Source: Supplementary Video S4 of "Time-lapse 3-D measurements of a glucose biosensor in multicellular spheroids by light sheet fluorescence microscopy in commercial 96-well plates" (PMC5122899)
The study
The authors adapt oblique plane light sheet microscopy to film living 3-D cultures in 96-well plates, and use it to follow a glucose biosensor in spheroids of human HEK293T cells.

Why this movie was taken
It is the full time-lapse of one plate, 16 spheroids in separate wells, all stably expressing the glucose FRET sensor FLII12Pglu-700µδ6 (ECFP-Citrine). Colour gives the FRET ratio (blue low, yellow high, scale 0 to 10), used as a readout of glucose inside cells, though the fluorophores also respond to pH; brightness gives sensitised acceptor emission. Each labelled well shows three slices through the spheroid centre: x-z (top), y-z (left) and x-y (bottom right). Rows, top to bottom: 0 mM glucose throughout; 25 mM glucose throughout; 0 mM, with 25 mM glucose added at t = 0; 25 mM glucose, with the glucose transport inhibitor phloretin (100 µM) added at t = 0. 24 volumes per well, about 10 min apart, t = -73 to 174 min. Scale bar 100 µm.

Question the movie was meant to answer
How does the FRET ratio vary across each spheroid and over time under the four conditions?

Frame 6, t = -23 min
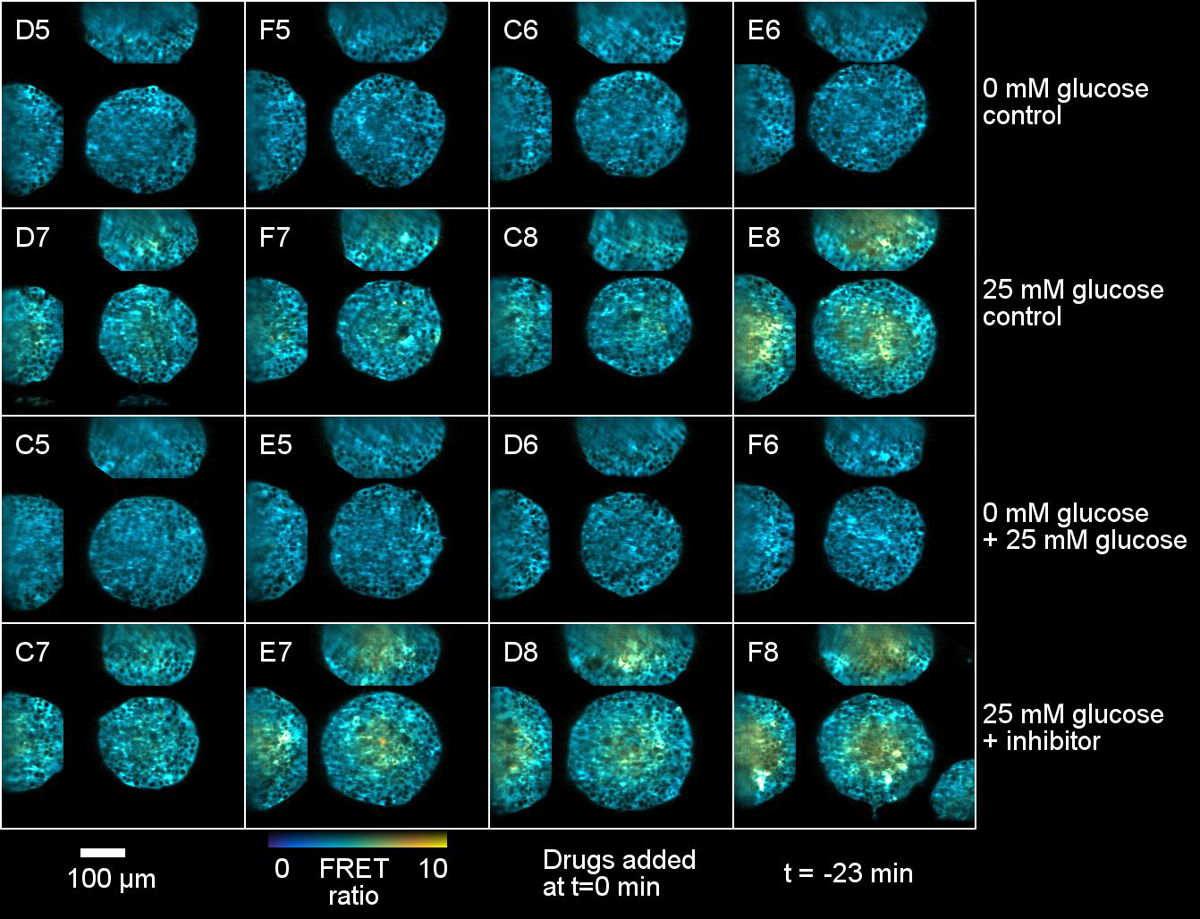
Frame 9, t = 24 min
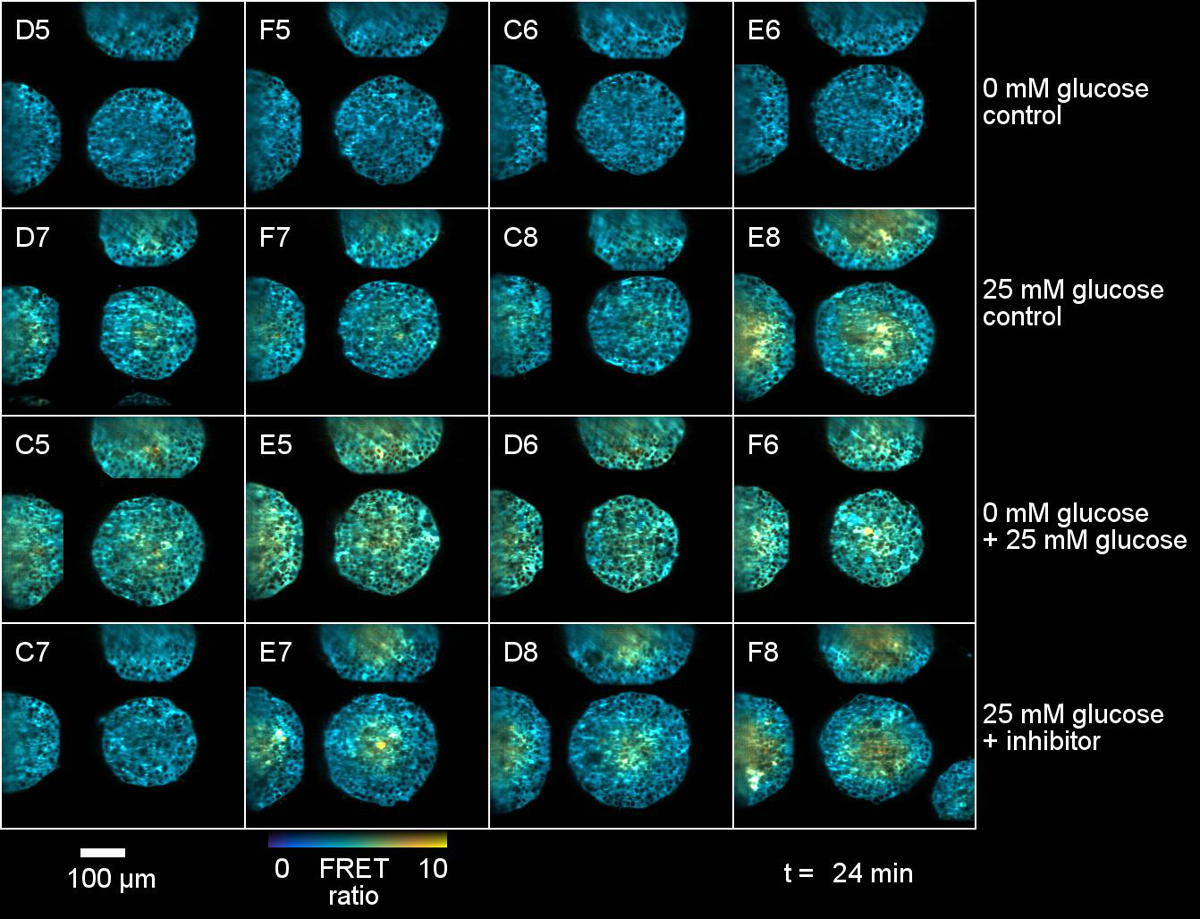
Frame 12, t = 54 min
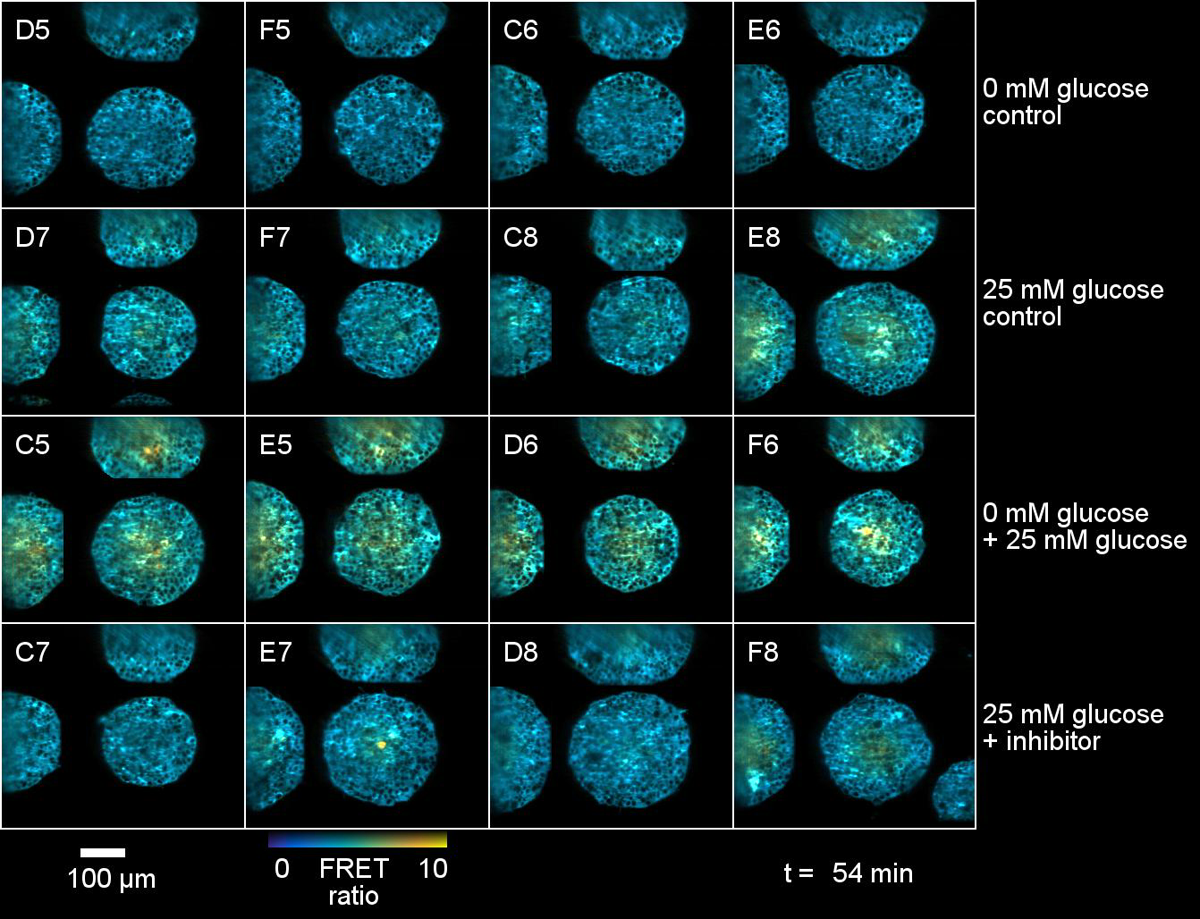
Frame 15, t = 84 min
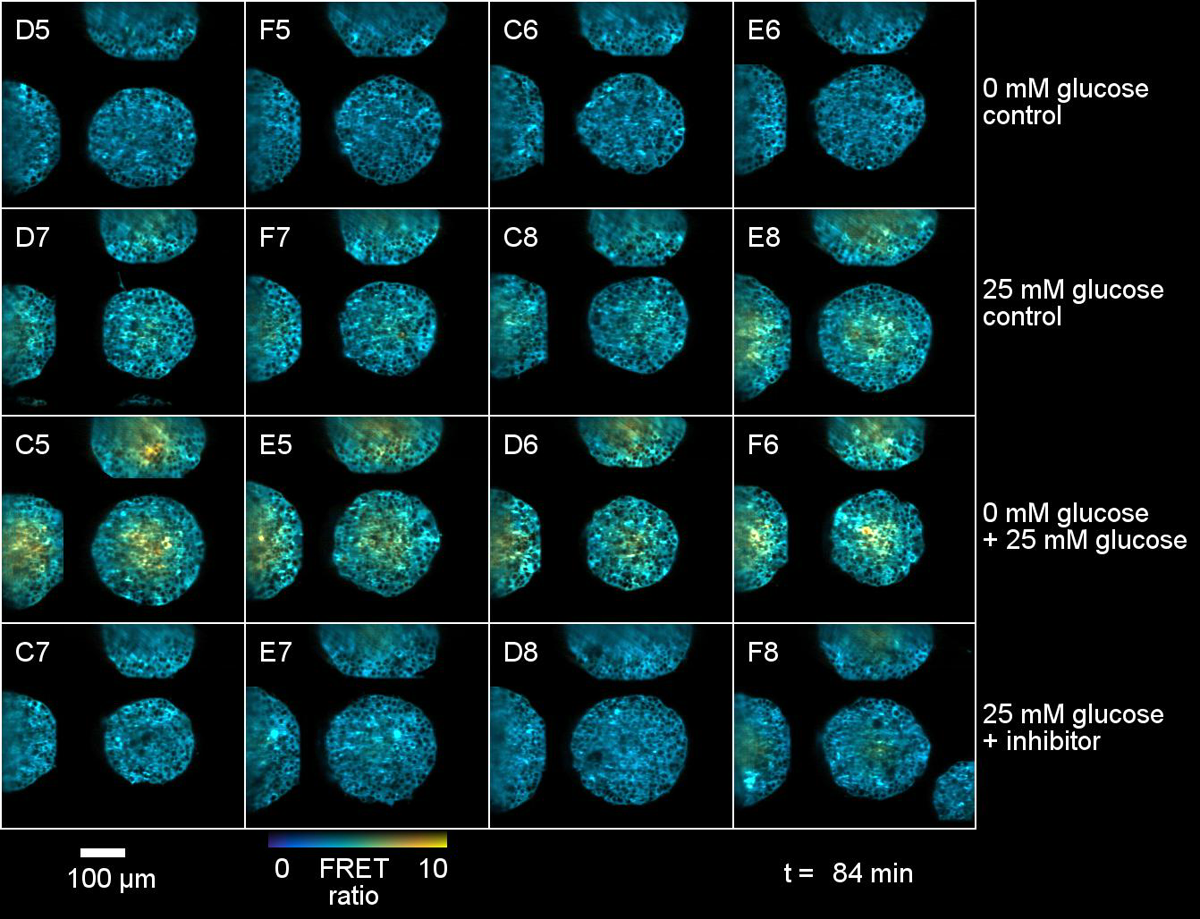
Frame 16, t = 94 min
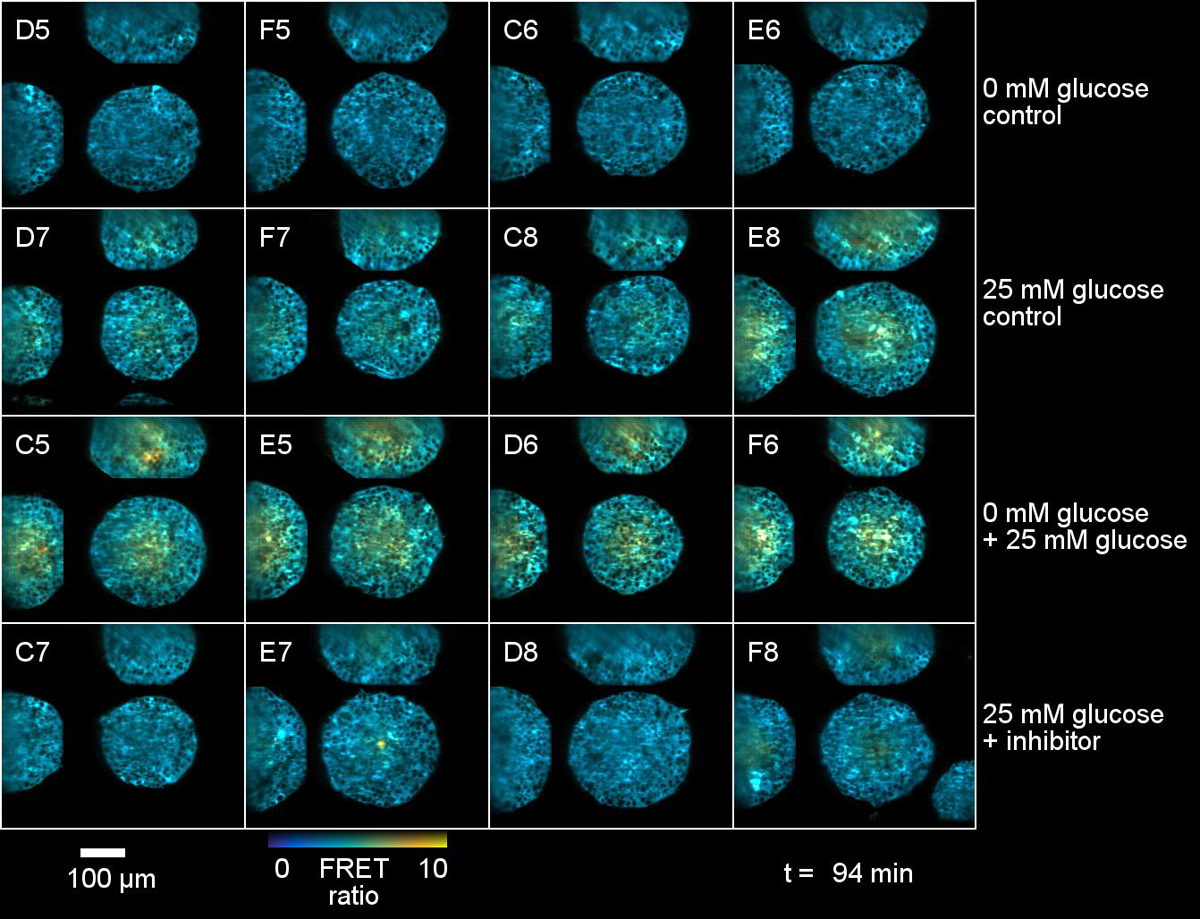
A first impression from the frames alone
A few cells keep a near-maximal ratio for almost three hours of transport block while their neighbours drain. Frames: the cluster stands out before the drug, is the main high-ratio remnant by frame 12, and is still high at frames 23-24. Its disappearances follow changes in x-y outline, so slice shift explains the blinking. Inference: the cells may lack hexokinase activity, have a leaky membrane that bypasses GLUTs, use a phloretin-insensitive entry route, or have damaged sensor. A leaky membrane would explain resistance to a carrier inhibitor without requiring a broken sensor.

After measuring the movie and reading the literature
One cell-sized spot ignores the glucose-transport blocker
In one of four spheroids given a glucose-transport blocker, a single cell-sized spot keeps a high glucose-sensor ratio for almost three hours while its neighbours fall to the starved level; a leaky or dead cell is the simplest reading, but the test that would exclude a false yellow signal could not be run.

Phloretin blocks the carriers that let glucose into cells, and in four treated spheroids the sensor ratio sinks to the starved level. In one of the four, E7, a single spot does not. What cannot be said comes first: the raw channels, a viability stain and a glucose-free wash are all missing, so the cause is untested.

What is seen: one compact body about 15 µm wide near the middle of the x-y slice, the size of one HEK cell. The detector finds it in 15 of 18 frames after the drug and in 9 of 9 from 94 min, against 0 of 27 in the other three wells. Its peak ratio is about 9 at 14 min and 8.0 at 174 min, while its surround falls from 6.1 to 3.86; deeper cuts read only 6.0-6.3. From frame 19 no spot pixel is clipped. The blinking is depth: absent in 6 of 6 shallow cuts, strong in 8 of 8 at the next three depth steps, and positive in 9 of 10 of the deepest.

What could it be? The medium still held 25 mM glucose, so a leaky cell would stay full with its carriers shut, and escin-permeabilised spheroids of this line reach 10.3-13. Elsewhere, isolated high-ratio spots depend on glucose: hits in 8 of 12 wells with glucose, 0 of 96 glucose-free panels and 0 of 24 pre-glucose panels. In the depth-sampled movie of C5, 0 of 90 plane images before glucose and 52 of 270 after hold such a spot. Those spots are mostly not fixed autofluorescence.

That does not settle E7. Those are other cells, not individually followed, and four glucose wells had none. One persistent object is too rare for its absence elsewhere to exclude an autofluorescent body, and its extra light is almost all yellow. I put a leaky or dead cell at about 45%, a false yellow signal at 35%, and a living cell with trapped or independently imported glucose at 13%. The first reader's leak idea is thus plausible, not shown.

The paper prints the spot in Fig 4d yet describes the ratio as uniformly low; its averages hide single cells. Figures 2, 3 and 5 add no mention. The nearest outside paper opened, PMC3411305, has phloretin blocking uptake with the same sensor, without a resistant cell in the passages read. What is left as new is one measured spot: a small result, and a caution for reading single cells in such maps. The public three-channel volumes could decide it.

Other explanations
(1) False yellow signal: autofluorescent body, or sensor with damaged donor (about 35%). For: in well-cut frames 14-24 the spot has about 1.4-1.7 times the surround's acceptor-channel brightness but derived donor from +6% to -18% (approximate, generic parula normalisation), so the excess is almost all yellow; it also barely responds to the drug. Against, weakly: a loaded sensor raises acceptor and lowers donor too, and ratio about 8 is within the sensor's range; no such body in 0 of 96 glucose-free panels.
(2) Living cell with retained glucose: weak hexokinase with carriers blocked (glucose trapped, no leak needed) or a phloretin-insensitive route (about 13%). For: some cells in C5, and by eye F6, are high within 14 min of glucose. Against: filled look; metabolism untested.
(3) One-cell pH effect (about 5%): authors say both fluorophores respond to pH; untested.
(4) Saturation, compression or different cells at different times (about 2%): unclipped in frames 19-24, same position, depth-locked, and printed in Fig 4d. Full 3-D identity tracking not possible.

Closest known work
Nearest: PMC5122899 (source, opened): prints the spot in Fig 4d without comment, and its escin Fig S8 shows permeabilised cells loading the sensor. Left as new: naming and measuring one persistent spot under phloretin, and counting glucose-dependent high cells in the other wells.
PMC3411305 (opened at passages): same sensor; phloretin 10-100 µM blocks glucose uptake in GLUTag and primary L cells, recorded cell by cell and averaged. Differs: 2-D; no persistent high cell in passages read.
PMC6879884 (opened at passages): glucose FRET sensor; cytochalasin B lowers and 3-bromopyruvate raises intracellular glucose. Bears on rival 2; no resistant cell in passages read.
PMC5309568 (opened at passages): SGLT1 imaging with a glucose FRET sensor; nothing relevant in the one passage returned.
PMC9941493 (abstract only): varying autofluorescence can hamper FRET, supports rival 1. PMC4394481 (abstract only): apoptosis by FRET light sheet in spheroids; different sensor.
Seven searches returned no report of single phloretin-resistant high-ratio cells in spheroids.

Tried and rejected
Slice shift as the cause of the spot: rejected; it explains the disappearances. Clipping as cause: rejected, frames 19-24 unclipped. Excess (surround-subtracted) ratio: unstable sign, neighbours are cells not background, not used. x-z slice as independent check: inconclusive; 7.3 near the spot's x at frame 8 only, and values of 8-10 at the edge rows are edge artefacts. First all-well detector gave no output, rerun as a check. First S3 detection was contaminated by static label text; redone inside spheroid masks. Several S4 hits in D7, F7 and D8 are weak (ratio 5.9-6.5) and were not checked by eye.

